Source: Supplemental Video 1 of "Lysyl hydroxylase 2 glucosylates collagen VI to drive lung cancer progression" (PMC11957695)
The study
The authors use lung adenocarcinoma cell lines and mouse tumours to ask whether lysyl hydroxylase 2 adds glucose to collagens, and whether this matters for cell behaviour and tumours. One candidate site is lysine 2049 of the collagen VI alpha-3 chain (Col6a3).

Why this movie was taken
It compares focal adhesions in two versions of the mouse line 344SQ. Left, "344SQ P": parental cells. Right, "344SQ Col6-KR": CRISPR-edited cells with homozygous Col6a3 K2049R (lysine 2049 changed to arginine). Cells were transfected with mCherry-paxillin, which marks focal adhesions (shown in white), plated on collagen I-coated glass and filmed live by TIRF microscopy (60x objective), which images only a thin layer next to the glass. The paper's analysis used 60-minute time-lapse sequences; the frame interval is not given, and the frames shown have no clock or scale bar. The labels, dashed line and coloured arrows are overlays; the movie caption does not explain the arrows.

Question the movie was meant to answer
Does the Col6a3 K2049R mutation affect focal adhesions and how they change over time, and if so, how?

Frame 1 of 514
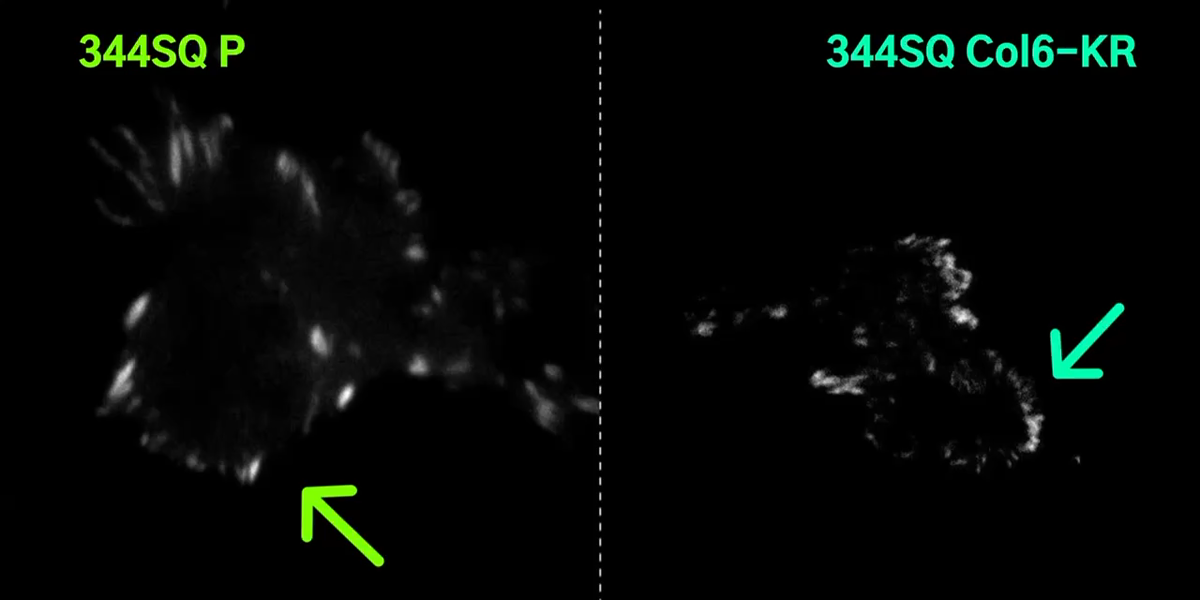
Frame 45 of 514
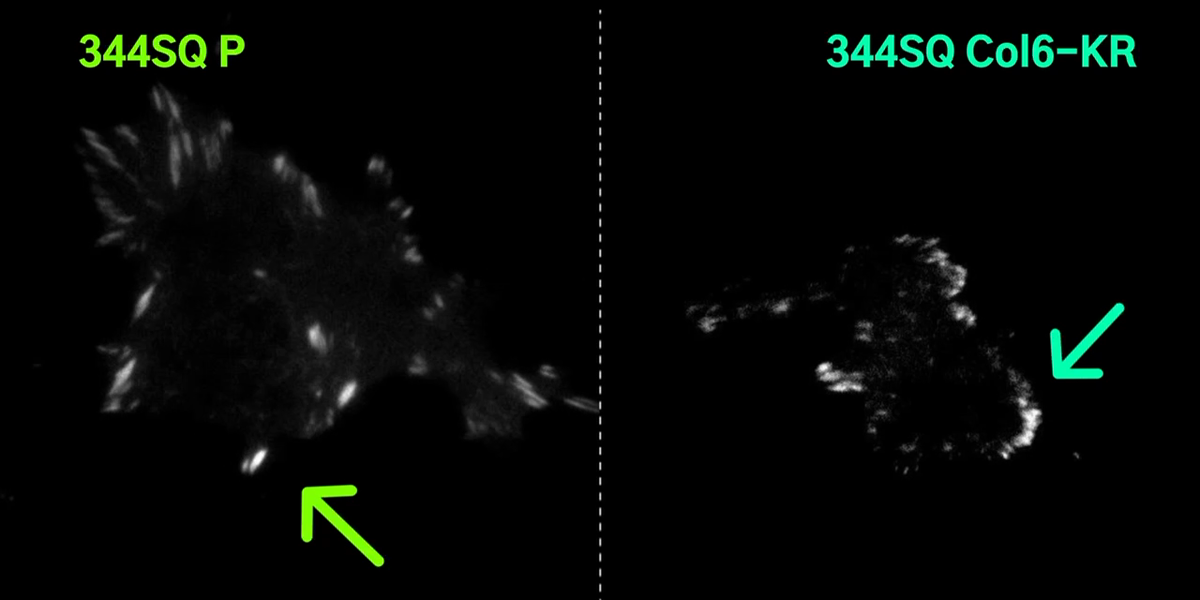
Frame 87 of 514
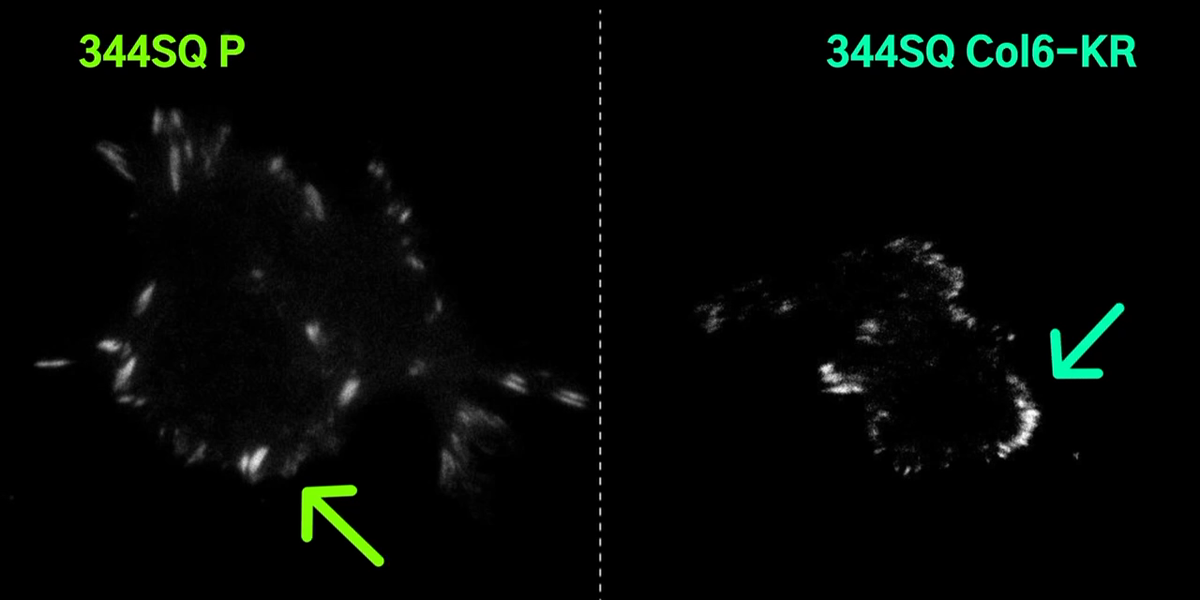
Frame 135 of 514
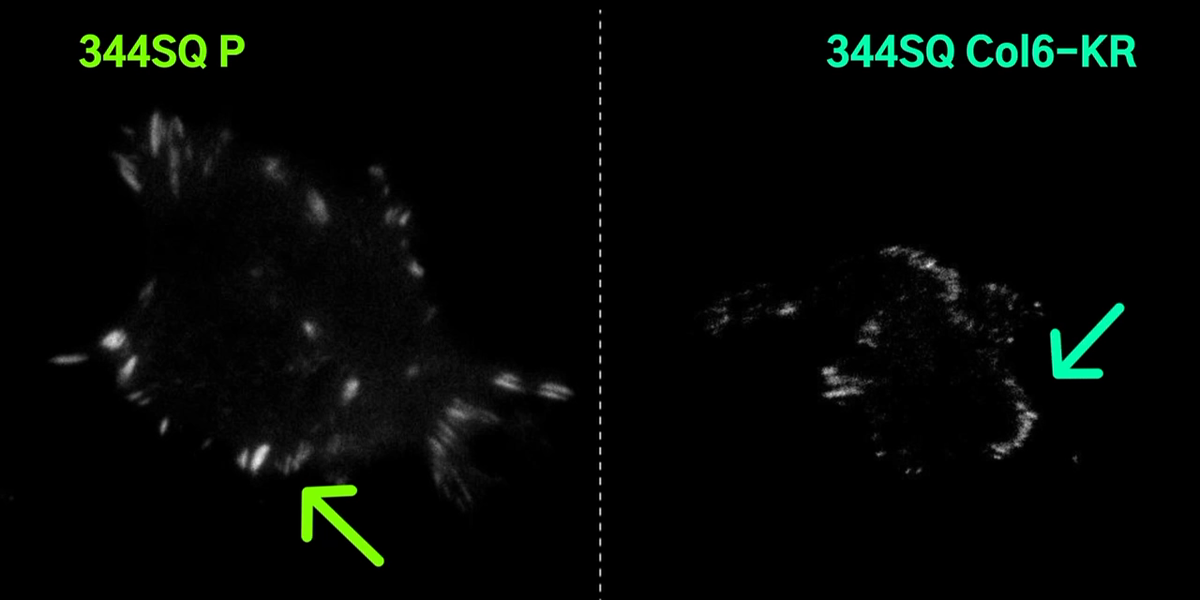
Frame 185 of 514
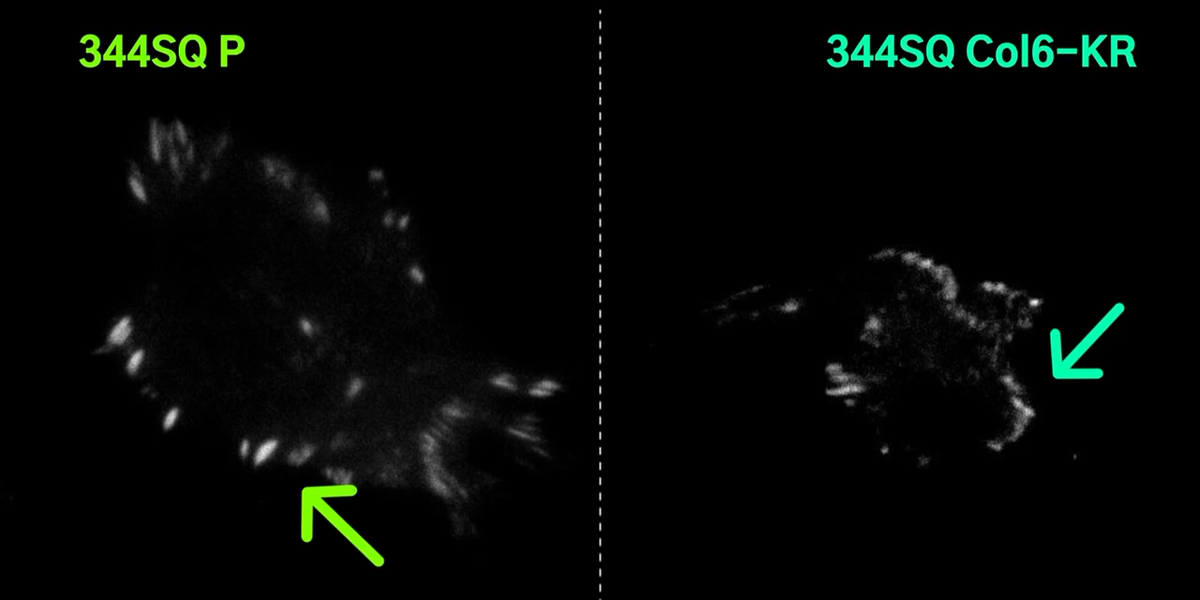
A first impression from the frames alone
One parental adhesion appears to last the whole movie, sliding along its own axis and fading then recovering. Seen: an elongated plaque near the upper margin at frame 1 can be followed to 511. It slides slowly into the cell roughly along its long axis, becomes diffuse around 185-250, sharpens again around 307-394 as the upper margin protrudes, and separates into strands by about 452. The notes recorded only its loosening and named a later flank plaque as the long-lived one. Known: sliding adhesions can persist by exchanging components. Inference: this adhesion was rescued, not dissolved, possibly when tension returned with the new upper protrusion. It matters for the question because a position-overlap measure scores a sliding adhesion as turnover, so parental turnover may be overstated.

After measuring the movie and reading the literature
One adhesion creeps inward for a whole movie
One cell-to-glass anchor in one lung cancer cell creeps inward through the whole movie without ever disappearing, dims, brightens again as the nearby cell edge spreads, then splits; whether pulling force causes this was not tested.

No test here can show tension or 'rescue': there is no actin, myosin, traction or FRAP signal, and this is one adhesion in one cell. What follows is what can be seen.

The elongated plaque under the upper margin of the parental cell is a real, persisting object. It is present in 120 of 120 distinct images, its largest step is 4.5 px and its contrast never nears background. An unseeded linker keeps it whole only at a high threshold, so continuity rests on the seeded track, the kymograph and the eye. It moves 48 px into the cell along its own axis. Other long-lived adhesions of the cell also move inward from different sides, so the stage did not carry it.

How it moves is mixed. Over the whole film both ends travel about 47 px, but not together: between frames 301 and 430 the inner end advances 19 px and the outer 10, and afterwards the outer end advances 9 px while the inner stops. Growth at one end and loss at the other therefore contribute, and bodily sliding is not proven.

The 'fading' is mostly broadening. The low point is near frame 292, later than the reader said, and even then the plaque is bright. It then gains about 1.6-fold. The median of 33 other adhesions stays flat, which makes focus an unlikely cause, but five of the 33 brighten at least 1.5-fold, some far from the upper margin. The rise falls in the window when the upper margin spreads, yet precedes the jump of the edge on its own axis, and the lagged correlation is weak. A link to the protrusion is possible; chance is a serious rival.

The measurement warning is narrow. In this cell a fixed-position test undercounts adhesions lasting beyond 60 images (2 against 10, or 1 against 12, weaker at the lowest threshold), but parental median lifetimes shift in both directions. The authors tracked spots in Imaris, so no flaw in their result is shown.

The paper shows what looks like this cell in Figure 6B, arrows on other adhesions, and plots only half-lives; its supplement adds nothing on sliding. The nearest paper opened, PMC11217342, describes inward sliding that ends in disassembly. What remains is a single trajectory that brightens in mid-slide: a new case of a known kind.

One weak lead: long-lived adhesions move further in the filmed parental panels than in the mutant ones, but the two parental panels differ more from each other than one does from the mutants.

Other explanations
(1) Loss and replacement by a new adhesion: about 4%. Against: no gap. For: the unseeded linker breaks the track at lower thresholds.
(2) Bodily sliding versus treadmilling: tested with end positions, not settled. Ends do not move rigidly: outer/inner +24/+17 px (frames 10-172), +5/+9 (172-301), +10/+19 (301-430), +9/0 (430-502). Some inner-end growth and outer-end loss is seen, clearest after 301. Mainly treadmilling about 50%; no molecular label to decide.
(3) Focus or TIRF-depth change causes the brightening: about 7%. For: other adhesions slightly narrower at 292-344. Against: median control intensity flat.
(4) Stage drift: about 3%.
(5) Paxillin-rich membrane over the plaque: about 15%. Against: background rose only a few grey levels while contrast rose by about 32.
(6) Ordinary intensity fluctuation that merely coincides with the protrusion: about 40%. For: 5/33 controls rise as much; mean-intensity dips of 1.4x occur in 6/29 and 2/32 long tracks of this cell.
(7) Position-overlap bias inflating parental turnover: seen only for long-lived adhesions of this one cell (10 vs 2 and 12 vs 1 pass 60 images by object vs fixed tracking at thresholds 14 and 20; 8 vs 5 at threshold 10). KR: 4 vs 5, 2 vs 2, 4 vs 5. Parental medians go both ways (12 vs 18, 13 vs 17, 19 vs 16), so no general overstatement. The paper used Imaris spot tracking.

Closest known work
Nearest opened: PMC11217342 (passages): KANK1 activation raises traction, then adhesions slide centripetally and rapidly disassemble. Same: inward sliding of a peripheral adhesion. Differs: sliding there ends in disassembly; here one adhesion brightens in mid-slide. That single trajectory is all that is left as new.
PMC8007706 (passages): inward sliding is faster with mutant beta3 integrin, wild-type measured too. Differs: no hour-long dim-and-recover history in the passages read.
PMC3136503 (passages): paxillin TIRF lineages linked image to image, with merge and split; sliding named as future work; assembly, stable and disassembly phases. Differs: no regrowth phase in the passages read.
PMC13081611 (passages): cites KANK2, slippage and central sliding adhesions.
PMC4714978 (passages): tension on stress fibres; background only.
PMC3767655 (abstract only): Rho-kinase inhibition releases paxillin and other proteins from adhesions.

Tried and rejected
Gap or replacement: not found. Focus as cause: unlikely by the control median. My earlier statement that 33 controls all stayed flat was too strong: that was the median; 5-6/33 rise at least 1.5x (a few may be tracker hops, since four are clustered at the lower right). Dim-and-recover as a special event: integrated dips above 1.4x in 12/23, 8/12, 30/42 and 24/26 long tracks (P1, KR, P2, WA), inflated by merges and splits; with mean intensity 6/29, 1/10, 1/71, 0/44 at threshold 12 and 2/32, 0/11, 2/62, 2/32 at threshold 20. Rigid sliding: not supported in every phase. Margin-to-plaque lag: weak. Population counts contaminated by the dashed line and partly by arrow fragments; a check excludes both. A check returned nothing.

